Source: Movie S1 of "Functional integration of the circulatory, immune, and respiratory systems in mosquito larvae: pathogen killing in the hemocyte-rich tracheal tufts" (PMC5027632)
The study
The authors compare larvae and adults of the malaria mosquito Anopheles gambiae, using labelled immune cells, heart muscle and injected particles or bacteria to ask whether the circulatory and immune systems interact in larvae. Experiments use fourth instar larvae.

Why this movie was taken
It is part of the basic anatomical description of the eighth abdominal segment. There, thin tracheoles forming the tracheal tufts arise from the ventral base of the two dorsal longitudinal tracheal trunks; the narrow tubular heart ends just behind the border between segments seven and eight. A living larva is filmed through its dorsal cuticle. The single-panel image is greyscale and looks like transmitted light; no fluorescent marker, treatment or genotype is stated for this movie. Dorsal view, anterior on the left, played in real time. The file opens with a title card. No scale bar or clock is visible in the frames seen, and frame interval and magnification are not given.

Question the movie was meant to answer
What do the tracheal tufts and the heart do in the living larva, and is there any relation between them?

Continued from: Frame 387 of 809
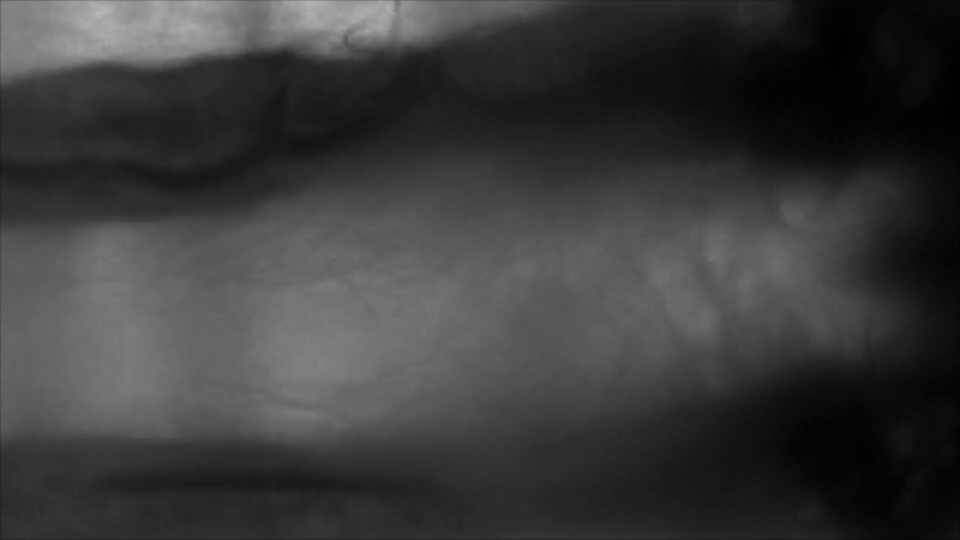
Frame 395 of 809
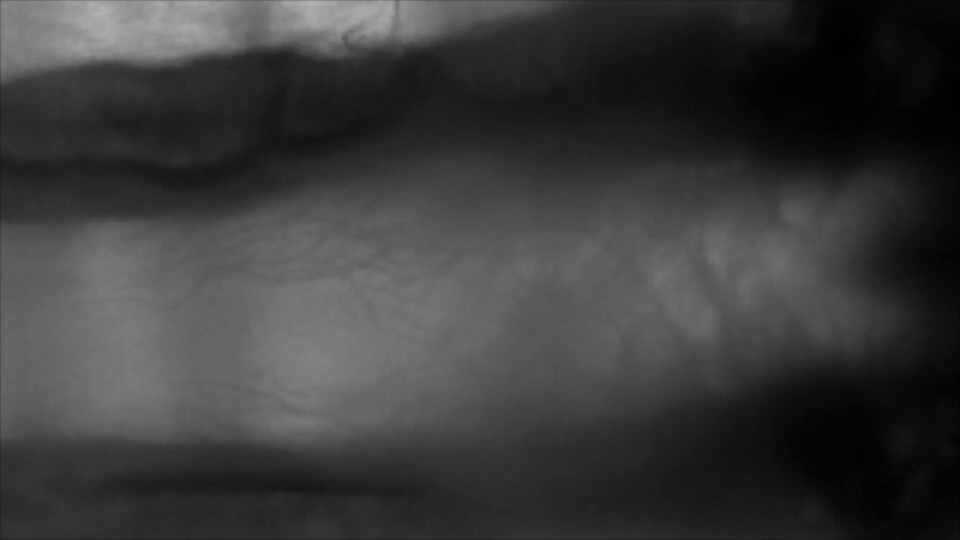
The tufts are finishing their return and coming to rest extended, with the last part of the recoil slower than the first. At the start the tracheoles are already back in the space between the trunks but soft. Over about four frames they sharpen and creep a little farther inward, and filaments reaching headward become clearer on both sides. After that they barely change, so the return I called complete last time still had a short tail.

A quick rebound that eases into a stop is what stretched or bent tracheoles would probably do as they relax against viscous hemolymph, although a relaxing, refilling heart could also draw them slowly into place. Part of the sharpening may be movement back into focus rather than lengthening. The trunks ease apart by about 1.5% at the same time, and the tracheoles come to rest in an arrangement closer to that of the first cycles, so the slow change seen around frame 320 is reversing.

No new fold occurs, as expected this early in a cycle of about 21 frames. The heart wall is still untraceable, so this settling cannot yet be matched to heart relaxation.

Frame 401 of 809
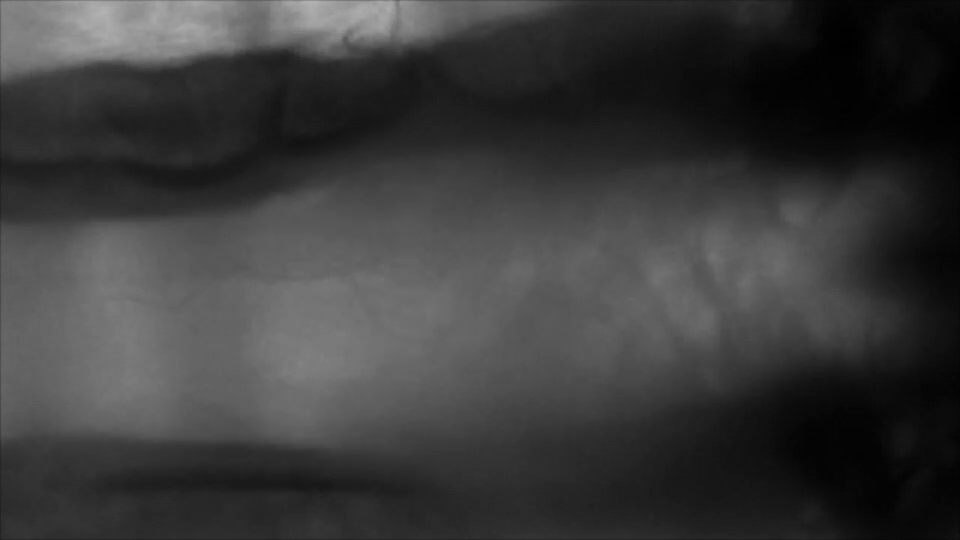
The tufts' driver fires again after a quiet hold, and this stroke starts far more sharply than the last return ended. The extended tracheoles barely change until frame 399. By the next frame most filaments on both sides have lost their definition together, and one frame later the space beside the trunks is nearly clear. The timing fits the cycle of about 21 frames.

A sudden departure after a slow settling supports an active stroke followed by passive recoil, as when heart muscle contracts and then lets elastic tracheoles reset.

The filaments fade largely where they lie, and a few faint lines stay near their old position, so I cannot confirm an outward fold this time. Much of the first movement may be in depth, which would suit a pull from the heart through attachments as well as displaced hemolymph; motion blur or compression could add to the fading. The trunks and tailward streaks move little, and the heart wall remains untraceable.

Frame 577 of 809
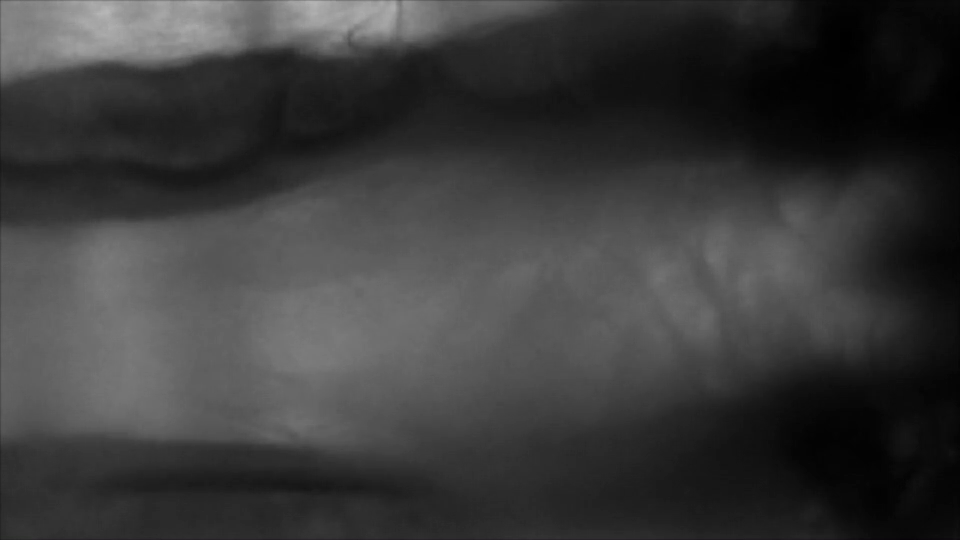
The tufts' driver is still running at about the same pace: similar points in the stroke at frames 401 and 573 or so are separated by eight cycles of 21 to 22 frames. The tracheoles start folded beside both trunks, are largely extended by 559, hold until about 569, then fade and lie bunched beside the trunks by 575, still folded but softening at 577. The fading at 401 was therefore probably passage into a fold, with movement in depth on the way.

The extended phase again takes close to two-thirds of the cycle, and leaving is slightly faster than returning. That keeps the case for an active fold followed by slower recoil, though both strokes take only a few frames. The pale midline area narrows with the fold, possibly because a midline organ or its surrounding hemolymph shifts. It has no traceable wall, so it cannot be called the heart contracting. Such steady repetition still suits a heart pacemaker better than gut peristalsis.

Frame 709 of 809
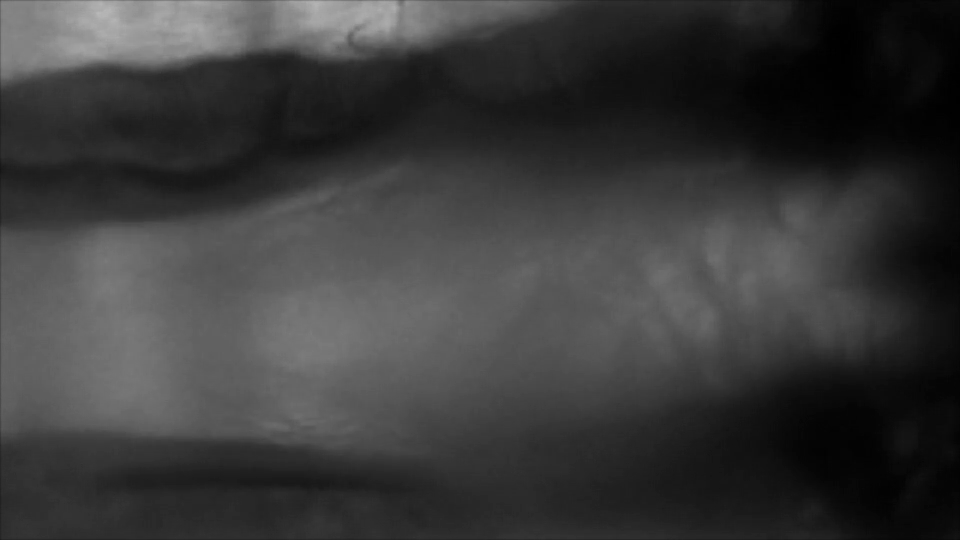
The tufts' driver has kept its pace and reach over about six more cycles, with no sign of fatigue. In the latest cycle the tracheoles go from folded beside both trunks at 687 to folded again at 709, so the period is still about 22 frames. They are largely back in the midline space by 690, hold their extended pattern from 693 to 701, shift slightly on both sides at 703, fade by 705 and are bunched beside the trunks by 707.

The resting position has drifted, however. The extended filaments no longer lie as they did near 564, and the trunks rest about 1% closer together, much like the change seen around frame 320. The beat carries on unchanged, so posture or depth seems to vary independently of the driver.

The departure takes about two frames, whereas the return starts quickly and then eases in over about five, which still fits an active fold followed by elastic recoil. The heart contracting and then refilling could also drive both.

The pale midline area is narrower in both folded states, tying a deeper change to the tuft cycle. It still has no traceable wall, so the heart remains the probable driver, and the choice between attachments and hemolymph flow stays open.

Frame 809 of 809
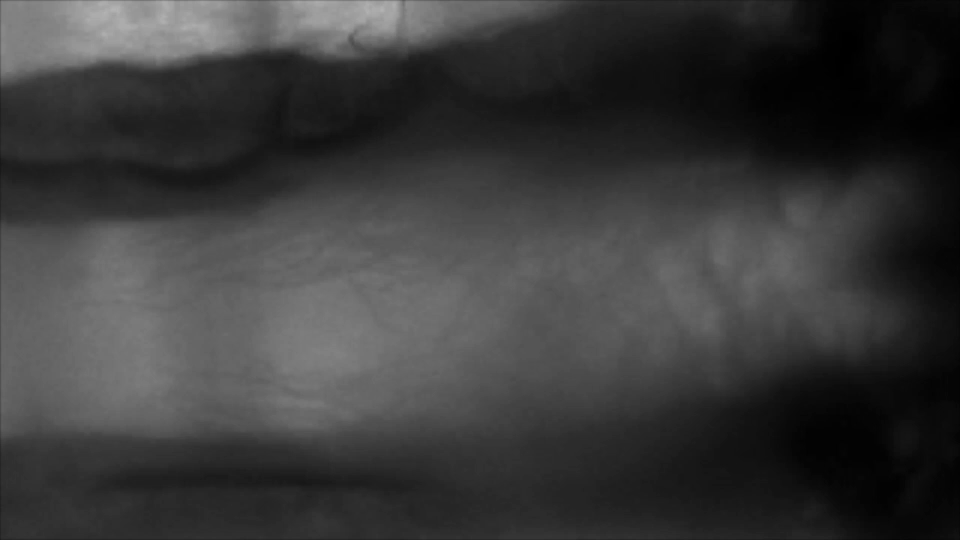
The tufts' driver is still beating as the movie ends. The folded states at 709 and 801 are 92 frames apart, which fits four cycles of about 23 frames, so the rhythm has slowed slightly from about 21.5 frames over most of the movie.

In the last cycle the tracheoles hold their extended pattern until about 795, fade by 797 and lie bunched beside both trunks at 799 to 801. By 803 they are mostly back but soft, and they sharpen through 809. A fast rebound with a slow tail is what stretched tracheoles or attachments would do once released. The pale midline area narrows with the fold and widens on the return, and the trunks draw nearly 3% closer and part again.

Overall, the larva shows regular, two-sided tuft movement far larger than the shift of the trunks. In the folds, the pale midline begins to dim near the tail end of the tufts up to about one frame before it does farther headward. That order matches a headward wave and supports the authors' heart-driven conclusion, though moving tracheoles could produce part of it. The heart wall was never traceable, so phase and mechanism remain inferred. Such motion would probably stir hemolymph around the tufts, but neither flow nor hemocytes can be seen here.

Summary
In this larva the heart ends close to the tracheal tufts, so its beat could move them and perhaps stir the hemolymph that bathes them. Only a title card shows until about frame 207; the larva appears by 211. From then to frame 809, fine filaments, probably tufts, cycle between the midline space and the trunks. In each cycle they hold an extended branching pattern (247, 395) for about two-thirds of the time, lose definition within about two frames, bunch beside both trunks (297, 383, 709, 801), then return quickly with a slower tail. Both sides move together, while the trunks shift by only about 1–3% of their spacing. All 27 folds after the first come 20–24 frames apart with no pause, slowing from about 21.5 to 23 frames near the end. That is about 1.4 strokes per second if playback is 30 frames per second, which is an assumption. A pacemaker-driven heart, with elastic tracheoles or attachments helping the return, probably explains this. The heart wall, hemolymph flow and hemocytes were never visible, so which heart phase folds the tufts remains a guess.

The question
Partly answered. The tufts clearly move, rhythmically and on both sides: they go from extended to folded and back between frames 357 and 365, again by 387, and again from 795 to 809. The regular pace favours a local driver over whole-body movement or irregular gut peristalsis. Three smaller changes keep time with the folds: the pale midline area narrows, the trunks draw together, and the tailward streaks shift slightly headward. The midline also dims near the tail end of the tufts up to about one frame before it does farther headward. That order is what the title card's wave-like heart contractions would give, since larval hearts beat only toward the head (PMC6121077). However, moving tracheoles could cause part of the dimming and no heart wall was seen, so the movie does not show causation or separate pulling attachments from hemolymph flow.

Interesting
First, the tufts fold outward just as the trunks draw slightly inward. Displaced hemolymph could push the tufts, or attachments could pull them in depth while also tugging the trunks. I am fairly sure of both directions, less sure of the depth component. Filming labelled heart muscle, tufts and injected particles together at high speed would test it.

Second, the resting arrangement of the filaments changes after about 317, largely recovers by 395–415 and changes again after about 620, while the extended share of the cycle stays near two-thirds. Posture or depth therefore seems to vary without resetting the beat. The changes are clear, their cause is not; filming at several depths with the body wall in view would test it.

Third, filaments farther forward swing widely, but streaks nearer the tail shift only slightly, toward the head. Force may be concentrated near the heart opening, or the tailward structures may be anchored or not be tracheoles. Serial sections, or cutting candidate attachments while the heart keeps beating, could distinguish these.

